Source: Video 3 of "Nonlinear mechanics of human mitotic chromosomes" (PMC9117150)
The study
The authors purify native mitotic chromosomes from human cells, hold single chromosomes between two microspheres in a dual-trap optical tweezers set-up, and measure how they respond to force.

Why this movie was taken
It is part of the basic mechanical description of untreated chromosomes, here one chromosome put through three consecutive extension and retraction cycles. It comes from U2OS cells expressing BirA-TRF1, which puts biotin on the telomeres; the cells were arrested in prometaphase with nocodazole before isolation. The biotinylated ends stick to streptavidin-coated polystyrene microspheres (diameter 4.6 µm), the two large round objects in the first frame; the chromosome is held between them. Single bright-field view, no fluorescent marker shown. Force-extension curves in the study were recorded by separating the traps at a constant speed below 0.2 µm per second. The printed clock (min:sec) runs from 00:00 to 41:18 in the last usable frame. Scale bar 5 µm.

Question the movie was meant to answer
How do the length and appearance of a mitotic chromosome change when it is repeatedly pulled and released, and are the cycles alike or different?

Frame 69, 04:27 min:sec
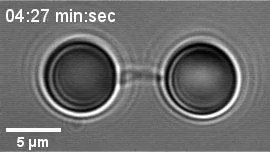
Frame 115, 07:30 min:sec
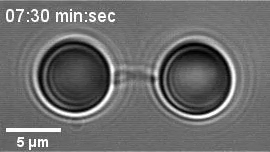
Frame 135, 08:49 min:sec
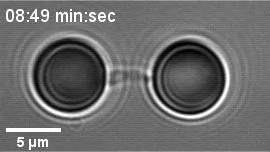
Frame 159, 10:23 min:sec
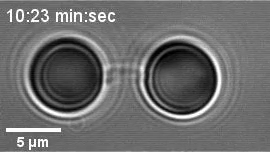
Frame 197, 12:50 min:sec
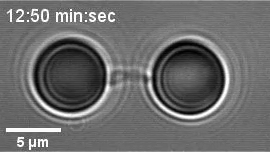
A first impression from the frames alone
Mullins-like memory: softening is complete by the first peak, later pulls rejoin the first-pull curve there, and fresh yielding may start only when the old maximum is passed. Seen (note measurements): at about 0.85 µm extension the partner stood about 0.5 µm farther forward in the first pull than in the second. At about 1 µm the gap is 0.2 µm, and at the peaks both length and partner position agree within about 0.05 µm. So the 0.25 µm shift is not a rigid length offset carried to the top: the virgin curve falls onto the later curve before reversal. Every retraction and reload then nearly retraces. The fourth pull follows the old path to the old peak, and the one hint of new yielding (partner stalls for one step while length grows by about 0.05 µm, just after 39:44) comes only after that peak is passed. Established: filled rubbers and some biopolymer networks remember their maximum load in this way (Mullins effect). Inference: weaker chromatin links, entanglements or bead contacts are spent up to the highest load reached, so the chromosome records its largest past load. A one-off attachment failure could look alike within three equal-amplitude cycles.

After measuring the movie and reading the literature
Chromosome's first pull softens it, partly by rupture
In the one chromosome filmed, the first pull needs more force than the three later pulls, but it meets the later curve largely through one sudden slip near the top, and some softening continues afterwards, so a memory of its highest past load is not shown.

The decisive test of a maximum-load memory, rising peak loads on fresh chromosomes, was not run and cannot be run on these movies. What follows is one chromosome pulled four times.

Both beads were tracked by two methods, with the left bead's displacement as relative force, assuming its trap is the stationary one. The core of the observation is real: the first pull needs more force than all three later pulls at the same length, the curves nearly meet at the peak, pull 4 retraces the upper part of pull 3, and one sudden lengthening at frames 607-609 follows only after the old maximum is passed.

Frame-by-frame curves change its meaning. Until frame 71 the first pull lags by about 0.2 µm at equal load. Within about 8 s the length then jumps by 0.09 µm while force drops, and about half the gap is gone. That looks like a rupture or slip, not a smooth approach. It is not the whole story: half the gap remains and the curve is shallow afterwards, so gradual yielding contributes. Nor is softening finished at the first peak. Loading work falls 44%, then 14%, then 8%, and the loops stay open. Pull 4 shows no clear slope change at the old maximum, and its one step comes about 9% beyond it, as load-dependent rupture without memory would also predict.

The step detector has limits. It also fires at very low load (frames 5, 171, 173), where the tether is slack, and the ring tracker shows mid-load steps that the symmetry tracker does not. I count only the two events seen by both, 71 and 607.

Other movies add little. Video 4's first two pulls differ by only 0.03-0.05 µm without an obvious rupture, and Video 2 is a single pull with no comparable step: the rupture-to-merge is found in 0 of 2.

The paper already plots this behaviour. Fig. 2c shows a raised first cycle, an arrowed force drop and a merge with later cycles; its caption reports possible small ruptures in 23% of first and 14% of third stretches. Extended Data Fig. 2b shows the raised first cycle at lower force without an obvious large drop, so rupture is not always needed. The text calls the response reversible.

I conclude that this is first-stretch conditioning, already visible in the source, here with one discrete rupture. Whether the chromosome or a bead contact gave way is unknown; both telomeric ends of a chromatid may attach to one bead. The memory claim remains an inference from one event. The newt-chromosome study that may come closest could not be opened.

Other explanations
(1) Mullins-type memory as the main account: about 0.12. The needed test, stepwise increasing peak loads on fresh chromosomes with rests, was not run and cannot be run on these movies. FOR: large first-cycle loss, near-coincident peaks, 0 steps over 3 sd in 3 reloads above load 0.3 and below the old maximum (symmetry tracker), and 1 step beyond it. AGAINST: further softening at loads no higher than before; no clear slope change at the old maximum; the step comes about 9% beyond it; only 1 pull exceeds the maximum; 14% of third stretches in the paper show ruptures (peak force per curve not given). Load-dependent rupture without memory predicts the same single event. Slight further softening in later cycles also occurs in rubber (established knowledge), so it narrows rather than excludes this rival.
(2) Attachment slip, second telomere detaching or bead rotation: about 0.4 as the site of the frame-71 event, overlapping the best explanation. Methods say both telomeric ends of a chromatid may occasionally attach to a microsphere; right-bead y drifts about 1 px per cycle.
(3) Tracking or focus artefact: under 0.05 for the first-pull offset and frame-71 jump (two trackers); likely for mid-load ring-tracker steps.
(4) Viscoelastic lag or incomplete recovery: contributes to open loops and perhaps to later softening; does not explain a sudden jump. Healing with rest untested.

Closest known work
PMC9117150 (source; opened) is nearest: same experiment, plots the first-cycle offset, rupture and merging. What is left as new is only the untested maximum-load memory, resting on 1 event in 1 chromosome. PMC12246412 (opened, passages): optical-tweezer stretching of single mitotic chromosomes; consistent behaviour on repeated extension up to 150 pN, rate-dependent; no stretch-memory claim seen. PMC14773 (Poirier 2000, reversible and irreversible unfolding of newt chromosomes): could not be opened, a lead from its title only; it may hold the precedent. PMC7528058 (opened, no keyword match). PMC8406421 (opened, only reference-list matches). PMC7362171 and PMC10383534 (not opened, search openings only): stress softening in rubber.

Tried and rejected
Mid-load ring-tracker steps (179, 183, 191, 373, 379, 549) set aside as probable focus artefacts, since the symmetry tracker does not list them; low-load symmetry steps (5, 171, 173) set aside as start-of-motion in a slack tether. Repeated frames: none in the main movie; Video 2 has many and they were removed. Baseline drift of the left bead is about 0.007 µm per cycle, too small for the pull 2-3 shift. Matching the movie to Extended Data Fig. 2b rejected as unproven. Ten literature searches found no stretch-history test on chromosomes in the results shown, but the search covers only open titles and abstracts. One paper id was opened in error and is irrelevant. Not run: stepwise peak loads, rests, depleted chromosomes (need new experiments).

